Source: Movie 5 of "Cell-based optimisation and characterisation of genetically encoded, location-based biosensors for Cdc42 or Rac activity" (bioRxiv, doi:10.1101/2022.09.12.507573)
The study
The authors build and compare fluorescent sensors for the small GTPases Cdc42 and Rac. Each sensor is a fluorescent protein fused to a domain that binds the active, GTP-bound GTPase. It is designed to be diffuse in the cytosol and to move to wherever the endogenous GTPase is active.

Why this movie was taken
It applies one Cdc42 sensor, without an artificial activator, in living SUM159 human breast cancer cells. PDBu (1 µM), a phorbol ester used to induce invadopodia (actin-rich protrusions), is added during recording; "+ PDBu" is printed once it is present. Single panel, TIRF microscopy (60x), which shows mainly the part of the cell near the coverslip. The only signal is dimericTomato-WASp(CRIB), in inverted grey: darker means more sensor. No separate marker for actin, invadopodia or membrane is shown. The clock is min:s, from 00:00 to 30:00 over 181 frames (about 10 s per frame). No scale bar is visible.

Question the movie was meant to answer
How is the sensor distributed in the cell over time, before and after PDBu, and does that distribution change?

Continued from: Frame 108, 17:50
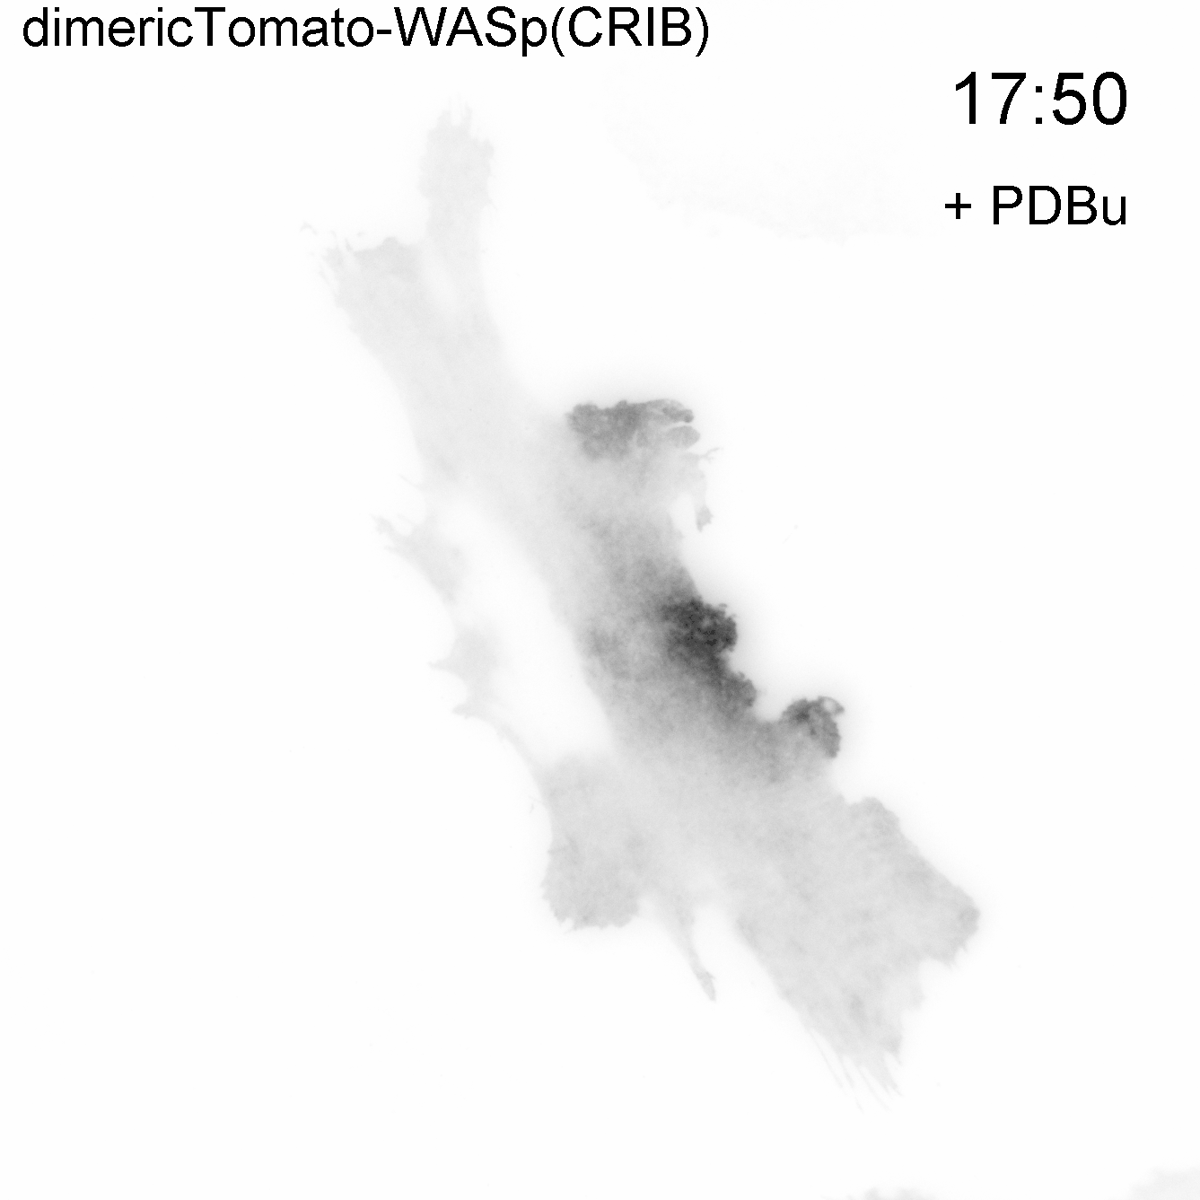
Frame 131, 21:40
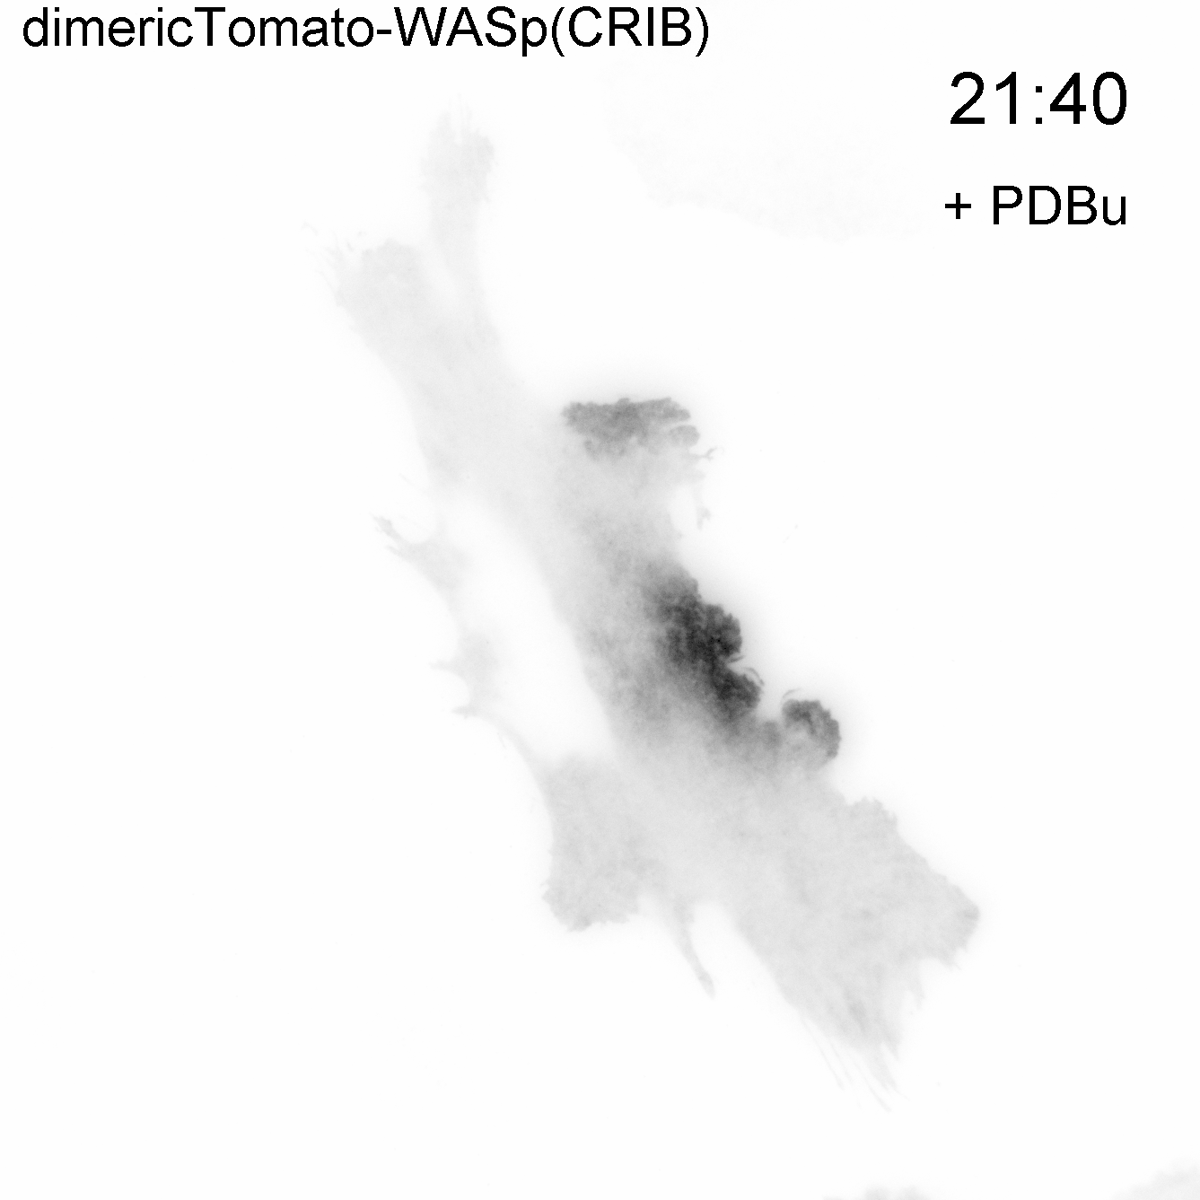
The cell extends its strongest sensor recruitment along the flank beside the cell body, so the favoured Cdc42 site becomes a zone rather than a single bump. The scalloped band below the cluster thickens into a second dense lobe that by about 21:00 briefly matches the first. By 21:40 the two form a nearly continuous, coarse-textured mass that also reaches up the margin. The cell edge hardly advances here, so most of the gain comes from denser sensor behind it. Local positive feedback could sustain this: in fission yeast, active Cdc42 recruits its own exchange factor through a scaffold (PMC7002011). Heaped ruffles or closer coverslip contact could contribute.

The neighbouring knob keeps cycling: its loop is gone by 18:30, a pale fringe flickers out around 20:20, and it ends as a dark-rimmed cap over a paler base. The scalloped lobe higher up holds its sensor, while the long extensions draw in only slightly. The cluster's mottling is partly stable, with small pale gaps that keep their places for minutes, but these are gaps between dense patches, not isolated spots or rings that would identify invadopodia.

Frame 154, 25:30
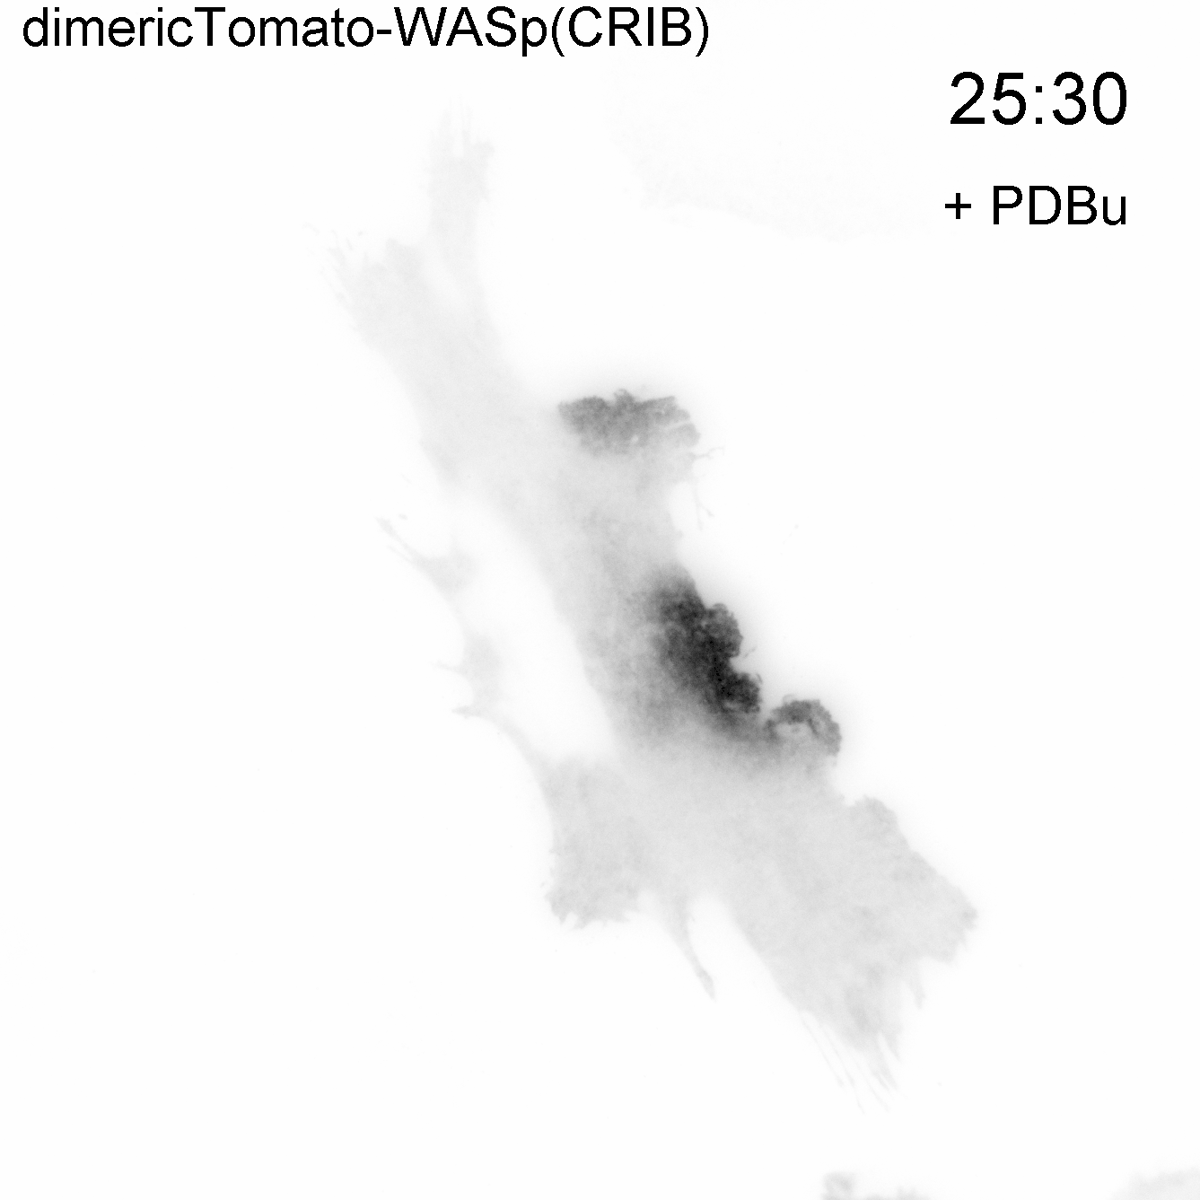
The cell first strengthens its main Cdc42 zone and then holds it nearly level. The two lobes beside the cell body gain sensor quickly from 21:40 to about 23:00, after which the upper one changes little and the lower one fills in more slowly until about 24:20; the outline hardly moves throughout. A domain that fills and then levels off fits local activation balanced by GTP hydrolysis and sensor turnover. Its surface flickers from frame to frame, yet most of the dense patches and small pale gaps keep their places for minutes, so the mass has a fairly stable internal architecture. Packed membrane folds or adhesive structures could look similar.

The neighbouring knob remodels most. It throws out a thin, detached arc at 24:00 that is gone within about half a minute, probably a ruffle. Its base was already pale at 21:40, and by 25:30 a dense inner limb joins the cap to the flank and encloses that base as a hollow under an arch. Cdc42 activity may be confined to the arch, or the hollow may be lifted from the coverslip, out of TIRF range.

The scalloped lobe higher up bulges slightly outward and keeps its sensor, while the tips of the long extensions fray and withdraw a little. Nothing here identifies invadopodia.

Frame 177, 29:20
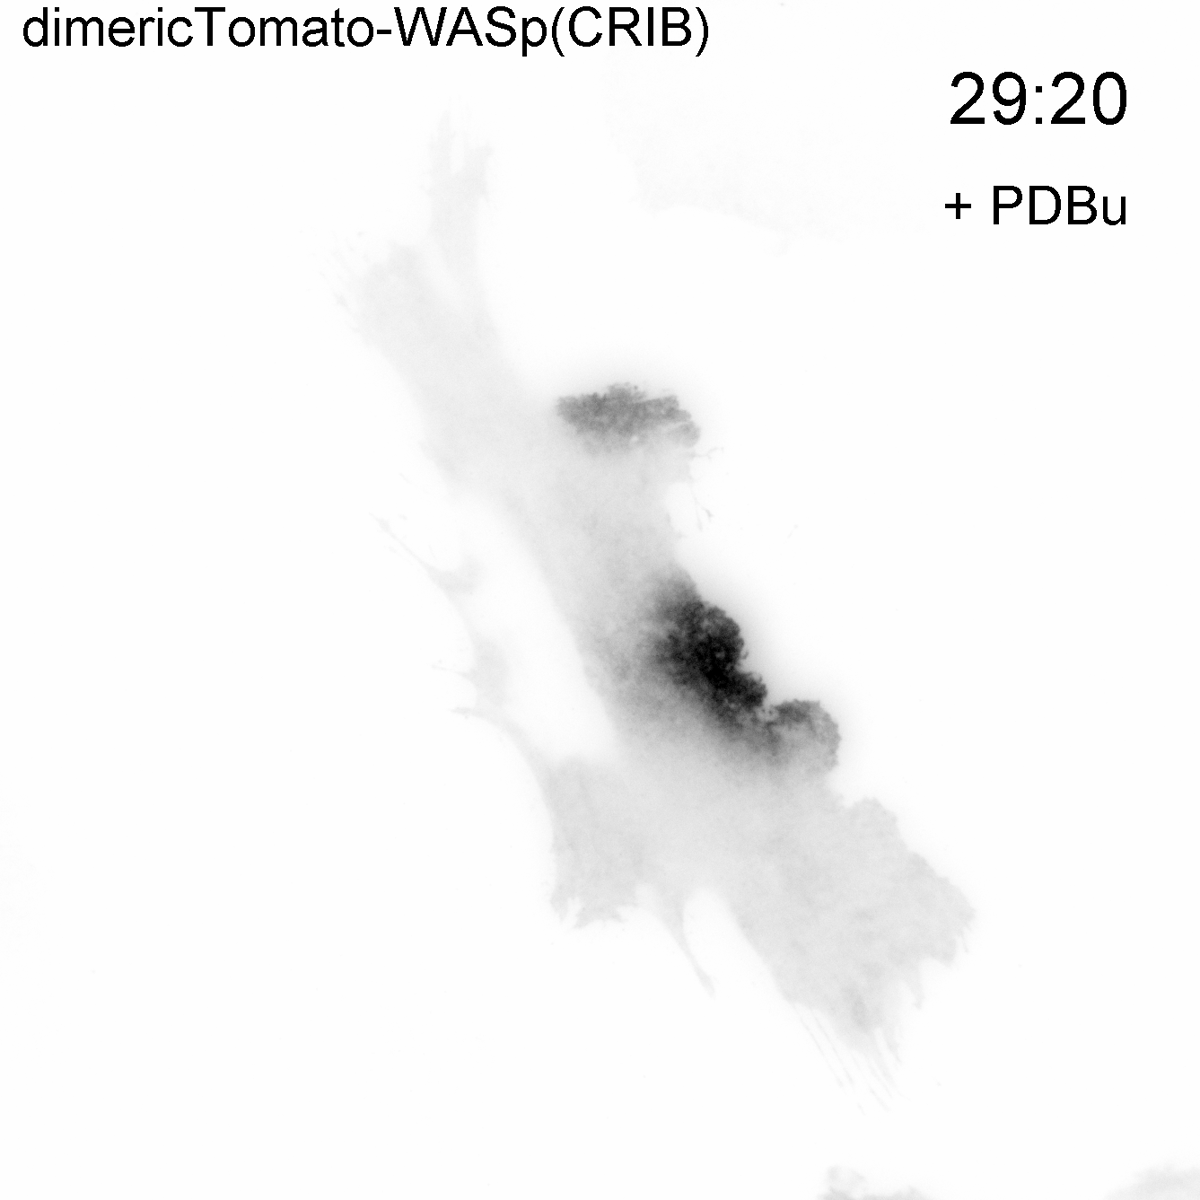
The cell strengthens its main Cdc42 site again without enlarging it much, so the steady level at 25:30 was a pause rather than a ceiling. The zone beside the cell body gains about a tenth more signal, nearly all of it by 28:10, and its two lobes merge more completely, while the cytosol above it stays pale. The long extensions fade further as their tips fray into thin threads and draw back. This again favours sensor accumulating locally, probably through sustained Cdc42 activation, although packed ruffles could add to it.

The neighbouring knob puts up a brief pointed fringe around 26:50. From about 27:30 its hollow slowly fills with moderate signal, leaving the densest sensor on its inner, upper side. Refilling within minutes suits membrane settling back onto the coverslip at least as well as renewed Cdc42 activity. The higher scalloped lobe keeps its sensor.

Nearly 28 minutes into PDBu, an initially diffuse sensor is concentrated at a few flank domains. The main one holds a lasting pattern of dense patches and small pale gaps, some of them curved, but no separate spots or closed rings, so invadopodia remain unproven without an actin marker.

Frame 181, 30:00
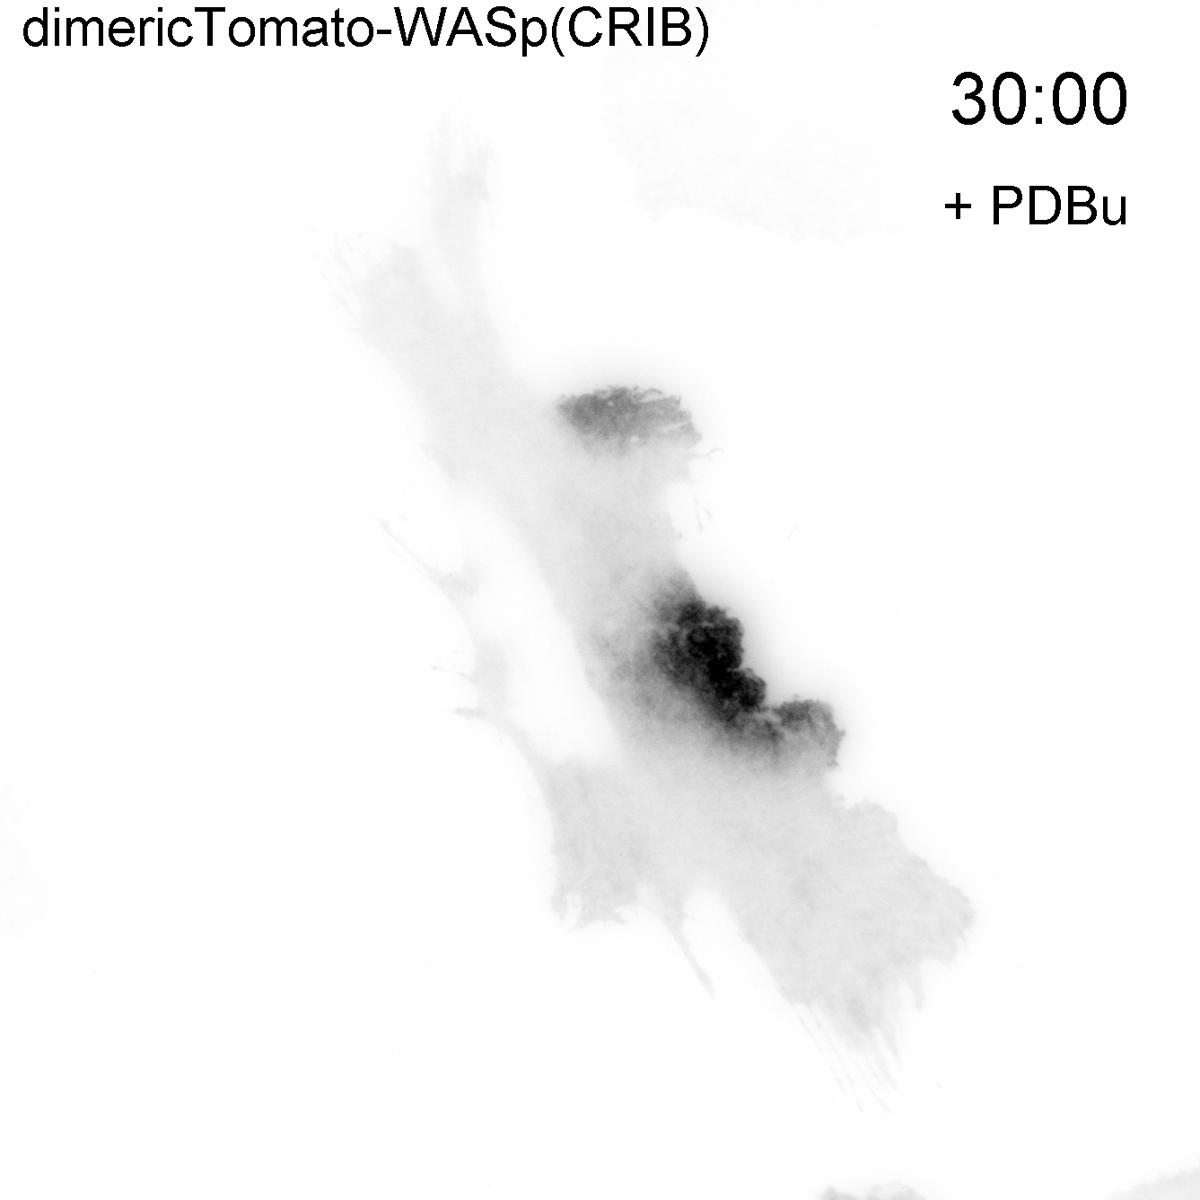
The cell holds its Cdc42 response in place over these last 40 seconds: the dense zone beside the cell body keeps its position and outline, and its small pale gaps largely stay where they were. Some of these gaps curve around a darker centre. That alone is not evidence of an invadopodium: in the study's control, a cell making dimericTomato without the CRIB domain also builds knobbly flank lobes with curved pale gaps after PDBu, so the pattern probably reflects membrane shape or coverslip contact.

The edges remain active. The neighbouring knob changes from a rounded to a more angular outline, and the higher scalloped lobe becomes more streaked toward its outer end, probably from small ruffles or folds.

The movie therefore shows a mostly diffuse sensor becoming concentrated at a few flank domains after PDBu, with one dominant by the end. The brightest site rises from about twice to about nine times the cell's typical signal, whereas in the control cell this contrast stays near one and a half. That favours real, CRIB-dependent recruitment by local, sustained activation of endogenous Cdc42, probably downstream of protein kinase C. A membrane or volume marker in the same cell would show how much folding and contact add, and a no-drug control would tie the change firmly to PDBu.

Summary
Active, GTP-bound Cdc42 normally opens WASp-family proteins, which drive Arp2/3 to build branched actin. The sensor carries only WASp's CRIB domain, so it should leave the cytosol wherever endogenous Cdc42 is active. Before PDBu (label at 01:30) it was mostly diffuse and densest under the cell body. PDBu directly activates protein kinase C, which probably acts on Cdc42 through exchange factors not seen here. From 01:50, sensor gathered under the body and at nearly every margin at once, peaking on many rims near 03:30. The response then narrowed to a few sites on one flank while the opposite lobes faded. From about 07:30 the densest point lay beside a small flank bump, which pulled ahead by 17:50, joined a second dense lobe by 21:40, levelled off between about 23:00 and 25:30, and grew denser again by about 28:10. The neighbouring knob kept extending and collapsing, probably by ruffling. Sustained, self-reinforcing Cdc42 activation fits this, with some contribution from folded membrane or closer coverslip contact.

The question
The distribution clearly changes. Sensor is diffuse at 00:00, shows patchy margin enrichment at 02:30 to 06:20, and at 17:50, 25:30 and 30:00 is concentrated in a few flank domains, one dominant. That domain gains signal while most of the cell fades, which bleaching cannot produce. Its contrast rises from about two to nine times the cell's typical signal. In the study's control cell, dimericTomato without CRIB keeps a contrast near one and a half after PDBu, although that cell also builds knobbly flank lobes. Shape and contact therefore change with the drug, but are unlikely to explain most of the enrichment. The study's companion movie shows two more sensor-expressing cells concentrating signal at a few sites after PDBu. No membrane or volume marker in the same cell measures the remaining contribution of thickness, and without a vehicle control the close timing supports PDBu as the cause but does not prove it. The main domain has a lasting granular texture, but similar gaps appear in the control, so it does not identify invadopodia.

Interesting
First, early sites dwindle as one flank zone takes over (03:30 to 30:00). In budding yeast, Cdc42 clusters compete for a shared pool of polarity proteins until one wins (PMC4728132). Something similar may happen here, or limited sensor may exaggerate the winner. The pattern is clear, the competition a guess. Locally activating Cdc42 by optogenetics elsewhere, across a range of sensor levels, would test it.

Second, the strongest domain lies beside the cell body rather than at either end of the long axis, while the small lobes on the opposite flank thin to spikes and the long extensions fray and draw in by 30:00. The cell may be starting to repolarise sideways. I am unsure, since its body barely moves. Longer recordings of many cells, with Rac and RhoA sensors, would show whether this predicts direction.

Third, the main zone grows denser with little edge advance after 17:50 and keeps its internal pattern for minutes, while the adjacent knob ruffles and remodels. Cdc42 may sustain different actin structures at each, with the zone possibly holding clustered invadopodia or heaped folds. I am moderately sure of the contrast. Imaging actin, cortactin and a membrane marker, with Arp2/3 inhibition, would distinguish these.

